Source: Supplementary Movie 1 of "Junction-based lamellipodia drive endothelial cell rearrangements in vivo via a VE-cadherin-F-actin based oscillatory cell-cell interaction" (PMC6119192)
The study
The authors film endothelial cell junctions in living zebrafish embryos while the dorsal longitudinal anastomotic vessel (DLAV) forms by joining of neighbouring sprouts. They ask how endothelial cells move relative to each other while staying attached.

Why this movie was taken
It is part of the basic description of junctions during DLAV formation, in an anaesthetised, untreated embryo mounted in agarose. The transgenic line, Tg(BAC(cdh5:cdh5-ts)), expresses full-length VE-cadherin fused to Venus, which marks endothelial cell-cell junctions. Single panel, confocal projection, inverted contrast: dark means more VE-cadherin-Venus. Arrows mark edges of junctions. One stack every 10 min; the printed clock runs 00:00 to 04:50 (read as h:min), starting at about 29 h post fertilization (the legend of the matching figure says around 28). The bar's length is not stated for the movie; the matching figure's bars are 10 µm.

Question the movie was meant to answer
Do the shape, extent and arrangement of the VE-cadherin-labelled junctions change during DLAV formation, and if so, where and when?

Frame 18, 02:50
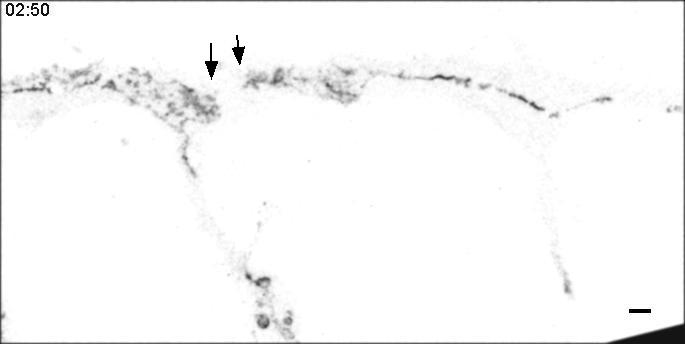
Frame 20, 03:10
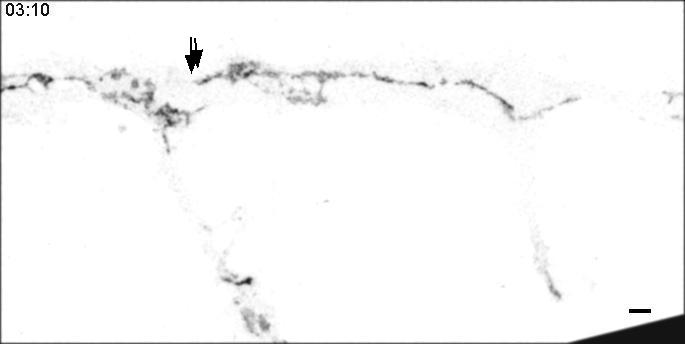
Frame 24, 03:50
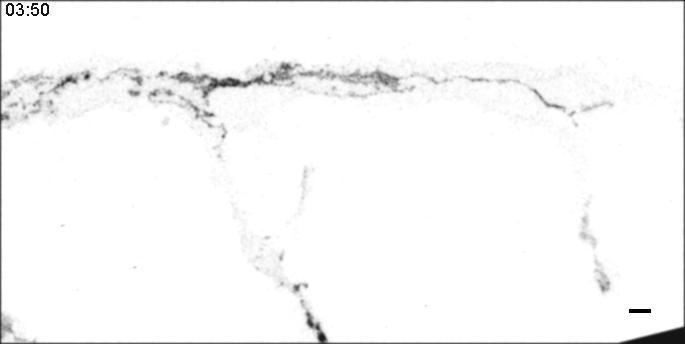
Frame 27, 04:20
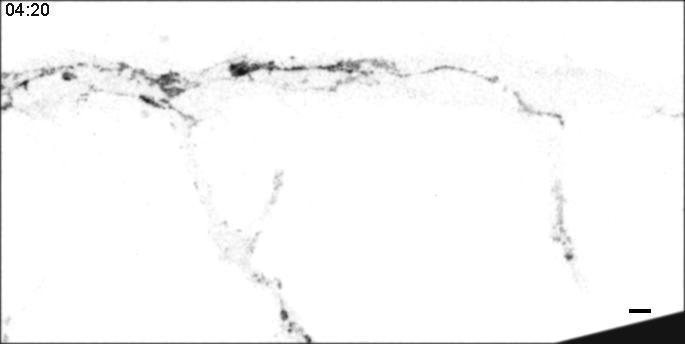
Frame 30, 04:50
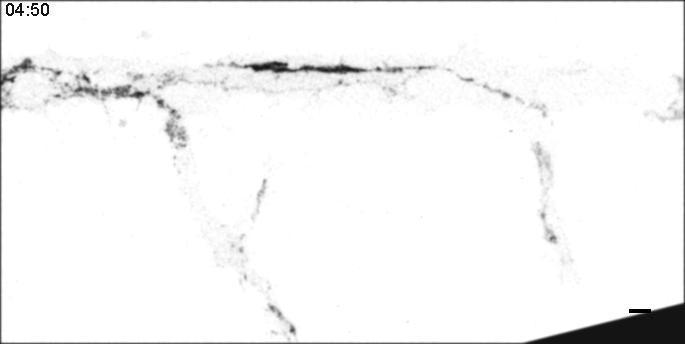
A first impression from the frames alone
A dense join parts within ten minutes and is replaced by two weak borders. Seen: a dense continuous line joins the two contacts at 03:50-04:00 and is absent from the same stretch at 04:10. Faint strands cross the stretch at 04:20, and two thin, roughly parallel borders span it at 04:30-04:40. Meanwhile the dense cluster on the middle side withdraws. Inference: two rings may merge by opening the wall where they met, so that the dense meeting line resolves into the dorsal and ventral borders of one longer ring. Recoil of the adhesion followed by re-contact is an alternative. A third is that the thin lines are only the outlines of one cell body seen edge-on, which would mean that no junction spans the gap at the end.

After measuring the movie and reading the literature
A new vessel-cell junction lets go, then reconnects
In one join in one live zebrafish embryo, the dense line connecting two cell-cell junctions of a forming blood vessel vanished within ten minutes of the frame the paper prints as its last stage, and two much fainter lines then spanned the gap.

What could not be tested comes first: this event has no second marker, no lumen label and ten-minute sampling. It is one join in one embryo. Its mechanism is therefore open.

As the dorsal vessel of a zebrafish embryo forms, separate rings of VE-cadherin junction lengthen until they meet, turning a tube one cell wide into one shared by several cells. The paper illustrates this with this embryo. Its last printed panel, at 4 h, shows the left ring and the middle junction joined by a dense line and matches frame 25. In the next frame that line is gone.

The parting is real. The weakest 10 µm along the best path falls from 94 to 14 in one step; the same join measured 7-15 while still open, and stretches without a junction give 6-10. A vertical line now closes the middle ring about 10 µm short of the left cluster, with bare cell beside it. Vessel signal is conserved: the gap loses signal and the strip to its right gains it for every drift tested. This suggests, but does not prove, that the dense material was drawn to the right. The cell itself stays continuous.

From 04:20 two thin lines cross the gap. The lower one is clearly above bare cell and as bright as ring borders elsewhere; the ventral cell edge shows no such line in 20 of 20 windows in frames 27-30. The upper line is weaker, partly within noise, and at first lies on the cell edge. Junction is the better reading for the lower line and only likely for the upper.

I favour release followed by new contact, at about 50%, because of the closed end. The first reader's merger, in which the meeting wall opens into two borders, stays possible (32%): new contact would have to spread faster than published elongation, and frame 26 is slightly above the darkest bare stretches.

The other join in this movie stayed closed, so 1 of 2 parted. The three other movies opened contain no meeting rings.

The paper's text does not mention the event, and its Discussion stresses junctions that are maintained. The nearest study opened shows wild-type rings in the same vessel refined by loop retraction. Ring detachment in rasip1 mutants and return to a unicellular tube in pruning are relatives. The primary papers on ring fusion were not available to me. What remains is modest: in this embryo a continuous line at one time point was not a lasting one. One-minute imaging with VE-cadherin, ZO-1 and an apical marker would decide between the readings.

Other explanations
1. Normal ring merger: the meeting wall opens directly into two borders, too faint to see at 04:10. About 32%. For: parallel borders mark a multicellular tube, rings interconnect, and the speed problem above. Against: the end line at x 228 with bare cell beside it.
2. Edge-on membranes (outline, overlapping flap, early lumen wall). About 13%. For: the upper line lies on the dorsal edge in frames 27-28 and is partly within noise; in frame 26 two of five ventral windows read 40-45, although I take this to be a remnant strand seen there. Against: the ventral edge in frames 27-30 reads 0.3-8.6 in 20 of 20 windows of the same length, while the lower line is 25-51. Supplementary Fig. 1c shows hardly any inflated segments before 35 hpf, making a lumen wall less likely.
3. Artefact (focus, sampling, drift). About 5%. Against: total conserved, changed state lasts five frames. One poorly sampled stack in frame 26 alone cannot be ruled out; it would favour rival 1.

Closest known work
Nearest, opened: PMC11564304 (passages). Same vessel, VE-cadherin-Venus; rings interconnect, lumens coalesce, and 7 of 9 twisted wild-type rings resolve by retraction of a loop with myosin enriched nearby. Differs: a ring between two cells, not two rings that had met.
PMC8380458 (passages): junction rings detach at the sprout base in rasip1 mutants; wild type keeps contact.
PMC3795766 (passages): multicellular tube returns to partly unicellular during pruning in the eye, over hours.
PMC4610218 (passages): DLAV cells with three junction rings; no parting in the passages.
PMC4401640: abstract only, regression as anastomosis in reverse.
Herwig 2011 and Lenard 2013 were not found in searches and not read; they could contain this.
Left as new: one example, without drug or known mutation, of a join between two DLAV rings lost within 20-30 min of forming and weakly bridged afterwards.

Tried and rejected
Registration was unstable in some steps (frames 28-29: 0 versus -16 px). A control at x 480-580 contained a real junction and was discarded. The longest-gap measure in frames 19, 21 and 23-25 picked places away from the join. The kink-to-edge distance in frames 24-25 includes the left cluster, so no recoil length is claimed; in frames 26-30 it stays at 303-335 px. My first null compared a minimum with single windows (mean 12.4, maximum 20.8, 35 non-overlapping windows; the first report wrongly called them overlapping); it was replaced by the matched minimum. The first ventral-edge control used one longer window; it was repeated with 23-px windows.

